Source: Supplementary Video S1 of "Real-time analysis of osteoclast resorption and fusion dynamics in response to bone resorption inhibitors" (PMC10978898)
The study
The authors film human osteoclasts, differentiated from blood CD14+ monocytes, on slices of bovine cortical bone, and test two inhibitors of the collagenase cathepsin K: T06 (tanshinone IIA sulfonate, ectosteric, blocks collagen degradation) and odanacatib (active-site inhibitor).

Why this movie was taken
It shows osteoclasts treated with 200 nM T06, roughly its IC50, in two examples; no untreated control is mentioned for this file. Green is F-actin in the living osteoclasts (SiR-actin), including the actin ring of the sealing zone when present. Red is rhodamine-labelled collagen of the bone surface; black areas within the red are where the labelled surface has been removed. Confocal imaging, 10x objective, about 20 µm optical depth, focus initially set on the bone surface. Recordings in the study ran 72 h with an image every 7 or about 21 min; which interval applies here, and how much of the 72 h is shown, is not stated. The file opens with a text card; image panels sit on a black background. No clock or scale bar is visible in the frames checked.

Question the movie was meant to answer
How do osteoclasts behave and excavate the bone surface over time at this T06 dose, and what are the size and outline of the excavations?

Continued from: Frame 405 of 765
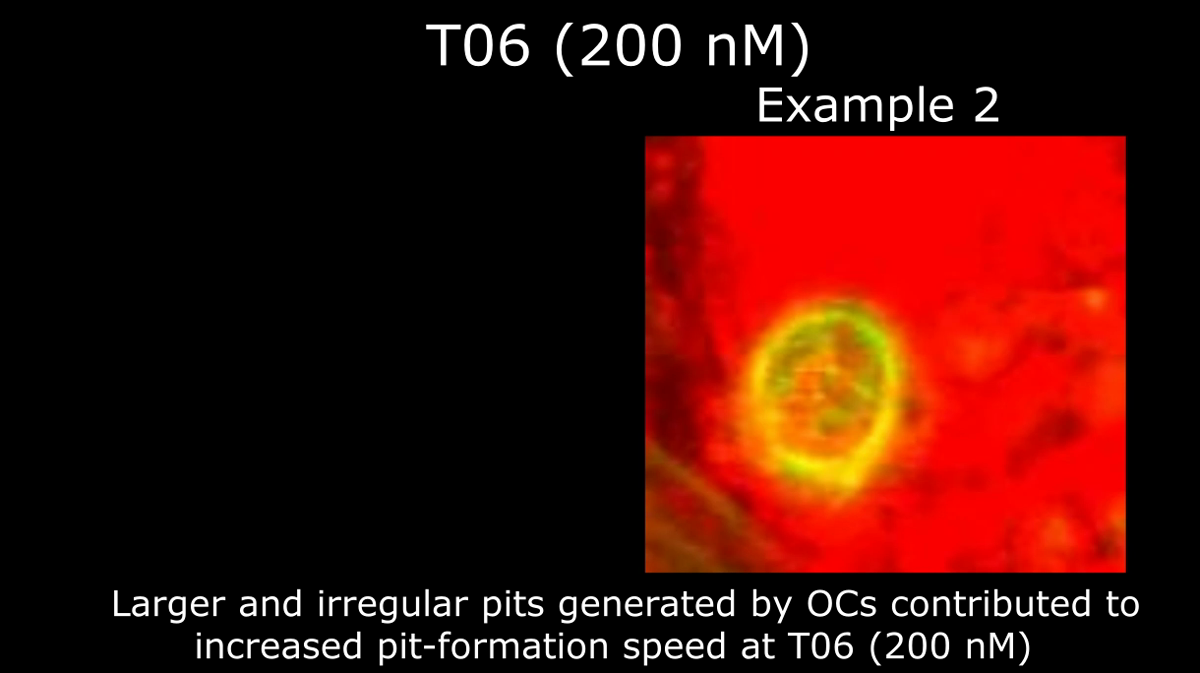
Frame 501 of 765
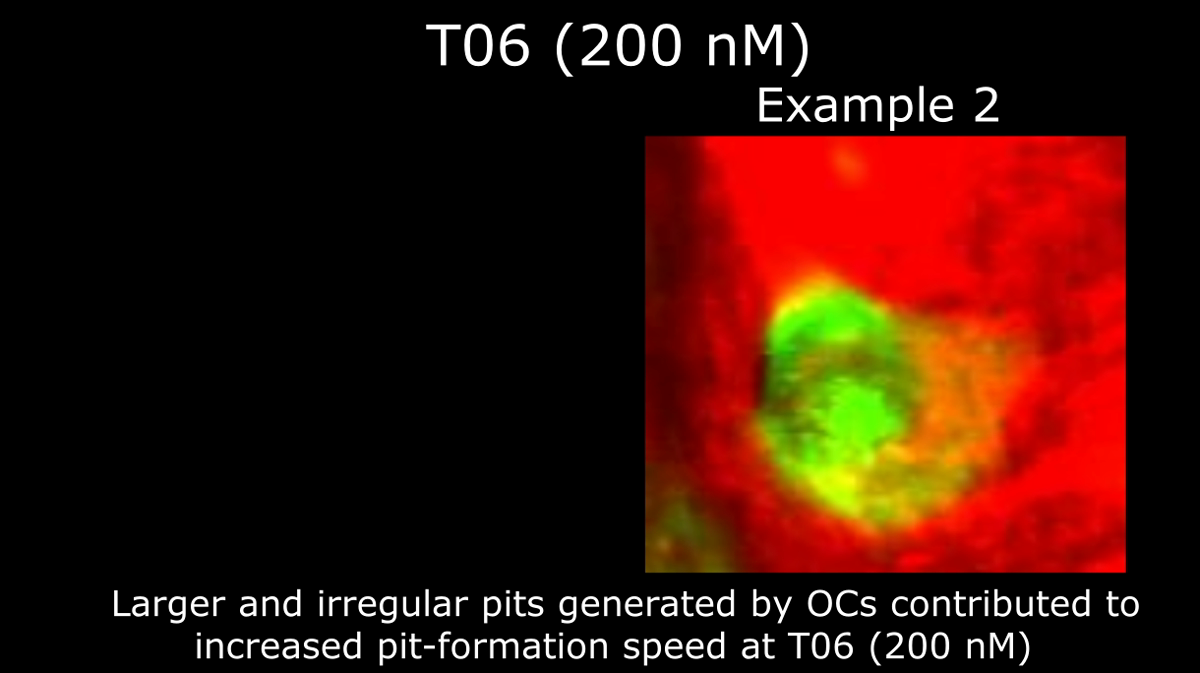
The second osteoclast clears labelled collagen inside its actin ring, so excavation proceeds under T06 here too. Early on the ring becomes rounder, and actin gathers inside it, first as a broken band and then over nearly the whole footprint, while thin cytoplasm spreads outside. Collagen dims over the same period and within the ring's boundary. That match supports a working sealing zone, and the inner actin is probably the ruffled border: in other time-lapse work, actin appearing within the ring together with collagen loss marks the start of a pit (PMC5482982).

As the collagen signal in the footprint gives way to nearly pure actin signal, the dense actin draws toward one side, briefly forming a ring-like loop, and uncovers a collagen-poor area behind it. Finally the pointed extension retracts and actin is divided between a ragged central patch and arcs at opposite margins. The cleared footprint keeps nearly the same outline during these shifts, so the actin is reorganising over an existing cavity rather than carrying excavation onto new bone. Whether this is continued resorption or the start of disassembly cannot be told, because the cell still covers the cavity.

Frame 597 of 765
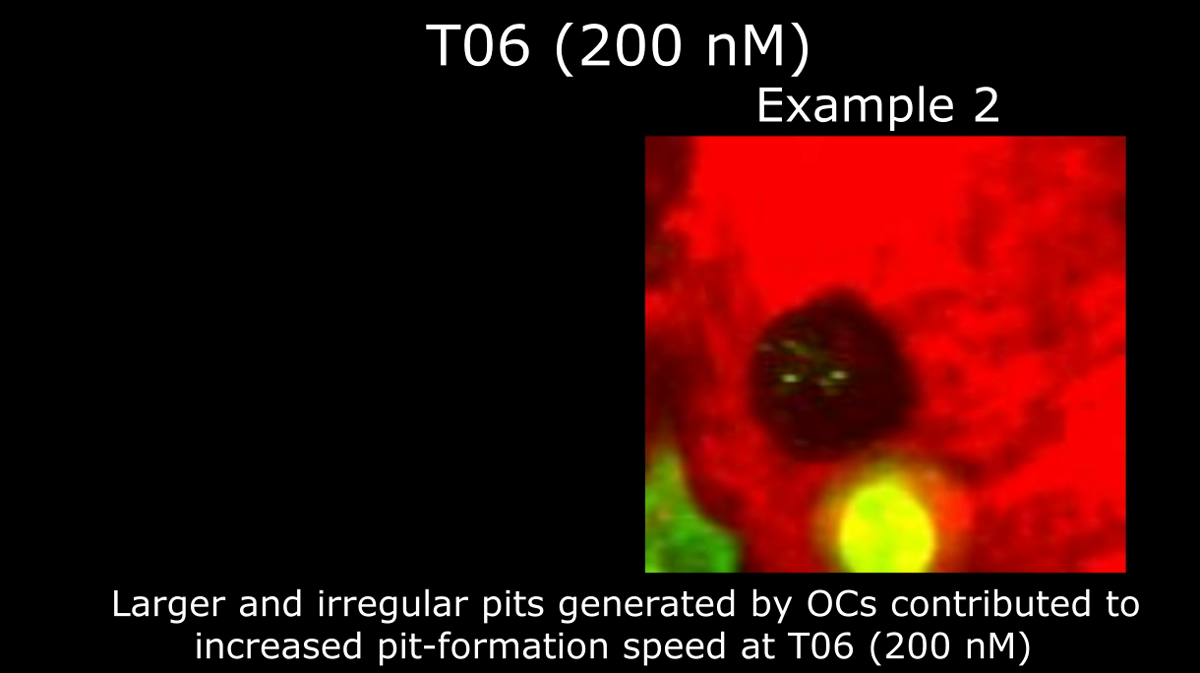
The second osteoclast ends its resorption episode and leaves a compact pit. Early in the interval it slides off one side of the cavity and partly returns, before its actin cluster gives way and the whole cell moves off, rounding up beside the pit. A smaller rounded actin-rich cell meanwhile enters from the edge of the field, comes up against the opposite side of the cavity and soon withdraws the way it came. It is a separate visitor rather than a piece of the osteoclast, and the two do not visibly fuse.

The rounded osteoclast keeps an actin core and an outer rim that later weakens. Nothing shows it clearing new collagen, so this rim looks more like cortical actin of a rounded cell than a sealing zone. The pit is nearly round with one small point, so the shifting actin did not produce a strongly irregular outline or a trench. Actin-channel specks inside it hold their positions and are probably residue or scattering. A rhodamine-rich patch briefly covers one edge, then goes, so the boundary itself holds. The cell at the far edge flattens and spreads without touching the pit.

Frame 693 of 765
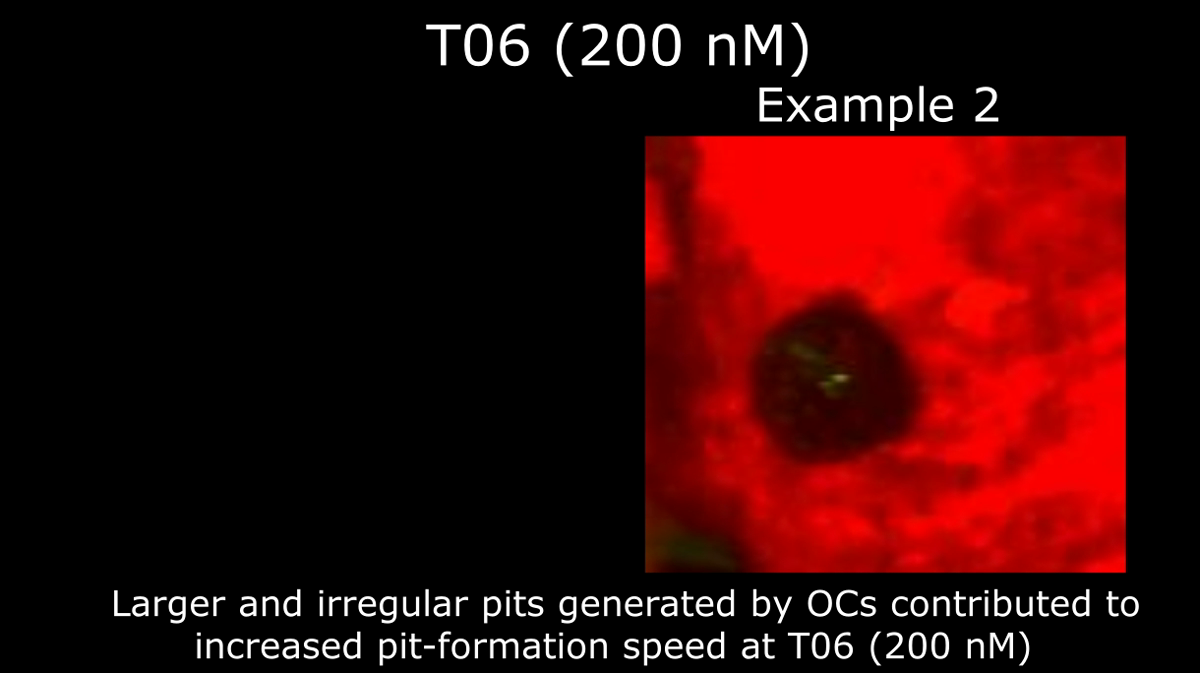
The second osteoclast's site passes into a non-resorbing phase. The rounded cell beside the pit is lost early and abruptly, leaving for a moment small granules that carry actin and rhodamine signal. It may have detached, broken up or migrated away, and the rhodamine-collagen beneath it is intact. This supports reading its actin rim as cortical rather than as a working sealing zone. Its strong mixed actin and rhodamine signal would fit internalised matrix, though label on its surface or bone signal from below could look similar.

The cell at the far edge contracts, spreads again along the margin, then dims to a trace as it leaves or rises out of focus, without approaching the pit. Smooth rhodamine-rich, actin-poor patches come and go on the bone, possibly debris or out-of-focus cells.

The pit keeps its nearly round outline and small point, so visible excavation again stops once the cell is gone. A faint actin haze passes over the pit floor, and as it clears one bright speck vanishes abruptly and for good, while its neighbour dims and later recovers. That speck was therefore probably loose actin-rich residue, while the dimming of the other could be focus.

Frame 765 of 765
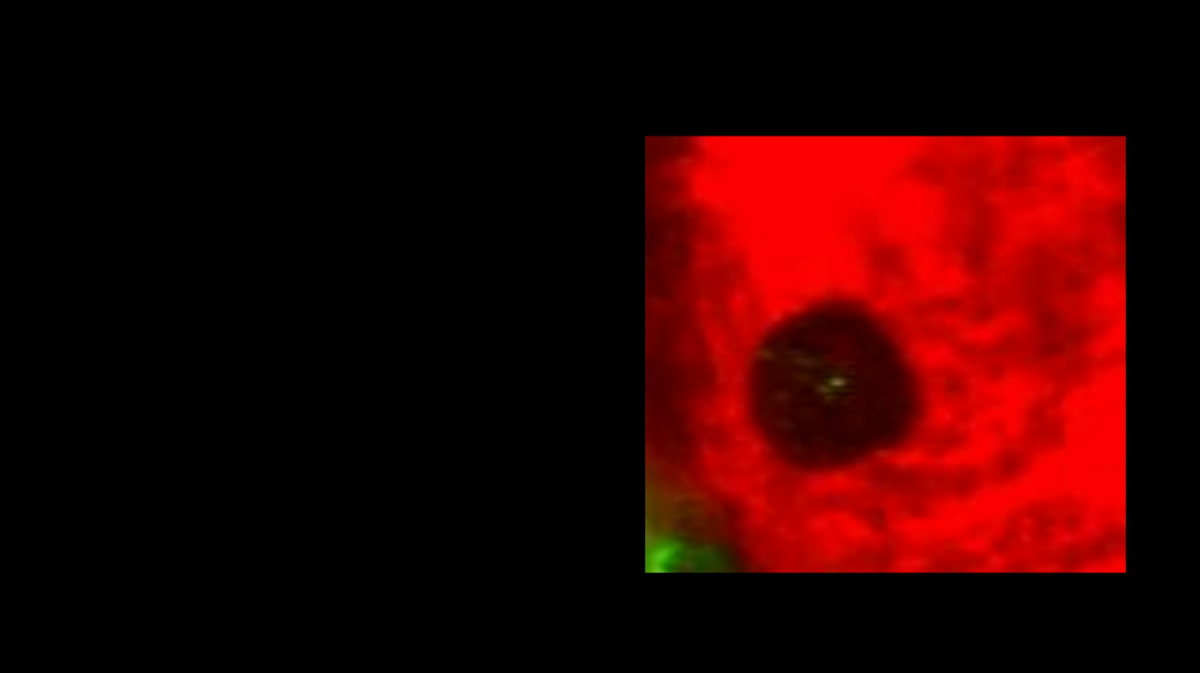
The second site ends at rest: its pit remains a stable cavity while other cells pass. A small rounded body, rich in granular rhodamine with a little actin signal, briefly sits inside the pit and then disappears. Soon afterwards a similar body appears on the bone nearby and breaks into smaller patches, and a smooth rhodamine-rich patch briefly laps over one margin, making the pit look notched. They may be motile precursors or macrophages carrying labelled collagen, or just debris; none leaves a mark, and the round outline returns. The actin-positive cell at the far edge returns and brightens late, without visible contact with the pit.

The brightest central speck stays in place, sharpening and blurring with focus, while several fainter ones fade, so attached residue that is slowly lost is a reasonable reading, with scattering still possible.

Across both examples, osteoclasts under T06 still removed labelled collagen, in single stationary episodes that left compact pits rather than trenches. The first margin was clearly fringed, the second nearly round. "Larger" and "faster" remain untestable here without an untreated control, scale or clock.

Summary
Osteoclasts resorb bone by sealing an area with an F-actin ring, dissolving the mineral there with acid and cutting the exposed collagen with cathepsin K. T06 at about its IC50 should weaken the collagen step, not abolish it. Times are frame numbers, because no clock is shown.

At the first site, a rounded osteoclast (frame 43) spread while a collagen-poor notch opened beneath it (about 55–103). It then formed an oval actin ring and gathered actin inside it as collagen dimmed over the site (113–139). By 235 the cell had left a compact pit. The pit stayed essentially stable through 403, while visiting cells formed no clear ring and removed nothing detectable.

At the second site, the osteoclast already had an actin ring (405). Actin filled the ring while collagen was lost within it (405–447). The cell shifted its actin over the cavity (501), then moved off and left a nearly round pit by 597, which persisted to 765.

Both cells therefore completed one stationary episode. Neither pit visibly grew after its cell left.

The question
The movie answers the question partly. Under this T06 dose, osteoclasts still removed labelled collagen, reorganised actin over one place and left without carving a trench (43–235, 405–597). The excavations were compact and about as large as the actin-dense part of the cell. The first was slightly elongated (about 1.25 times longer than wide) and irregular, with a fringed margin at the ends of collagen bands and a narrow corner (371); the old collagen-poor patch lies outside it. The second was nearly round with one small point (765), so irregularity was not consistent. The same paper's untreated Supplementary Video S2 also shows compact pits, one of them star-shaped, so neither a compact nor an irregular outline is specific to T06. Absolute width and speed cannot be measured. Depth has only a lower bound, if the labelling matches this group's earlier protocol: rhodamine then reached about 5.7 µm, and its full removal meant at least 4.9 µm of collagen lost (PMC5482982). "Larger" and "faster" need an untreated control at a known scale and clock. Two selected cells cannot show what T06 caused.

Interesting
First, in both cells actin built up inside the ring while collagen was being lost, before the pit was exposed (113–163, 405–447). Earlier time-lapse work reads this as the ruffled border forming (PMC5482982), which I think is likely here. Why actin later drew to one side or shrank before departure (175–181, 459–501) is less certain: it may be ruffled-border withdrawal or movement over the cavity. Three-dimensional imaging of actin, vinculin and a ruffled-border proton pump with a pH sensor could show when acid release stops.

Second, the first pit began as a notch beside the long collagen band and became fringed where bands ended, whereas the second, on less banded bone, was nearly round. Gaps between the bands were visible before that pit opened (53–107). Local fibre organisation may shape the margin as much as T06 does. This is tentative, with one pit of each kind. Mapping fibres by second-harmonic imaging before resorption, with and without T06, would test it.

Third, small rounded bodies rich in rhodamine visited both sites (249–261, 705–745). They could be motile cells carrying labelled matrix, or debris; confidence is low. Nuclear, membrane and lysosomal labels, with lineage markers, would distinguish uptake from surface label.

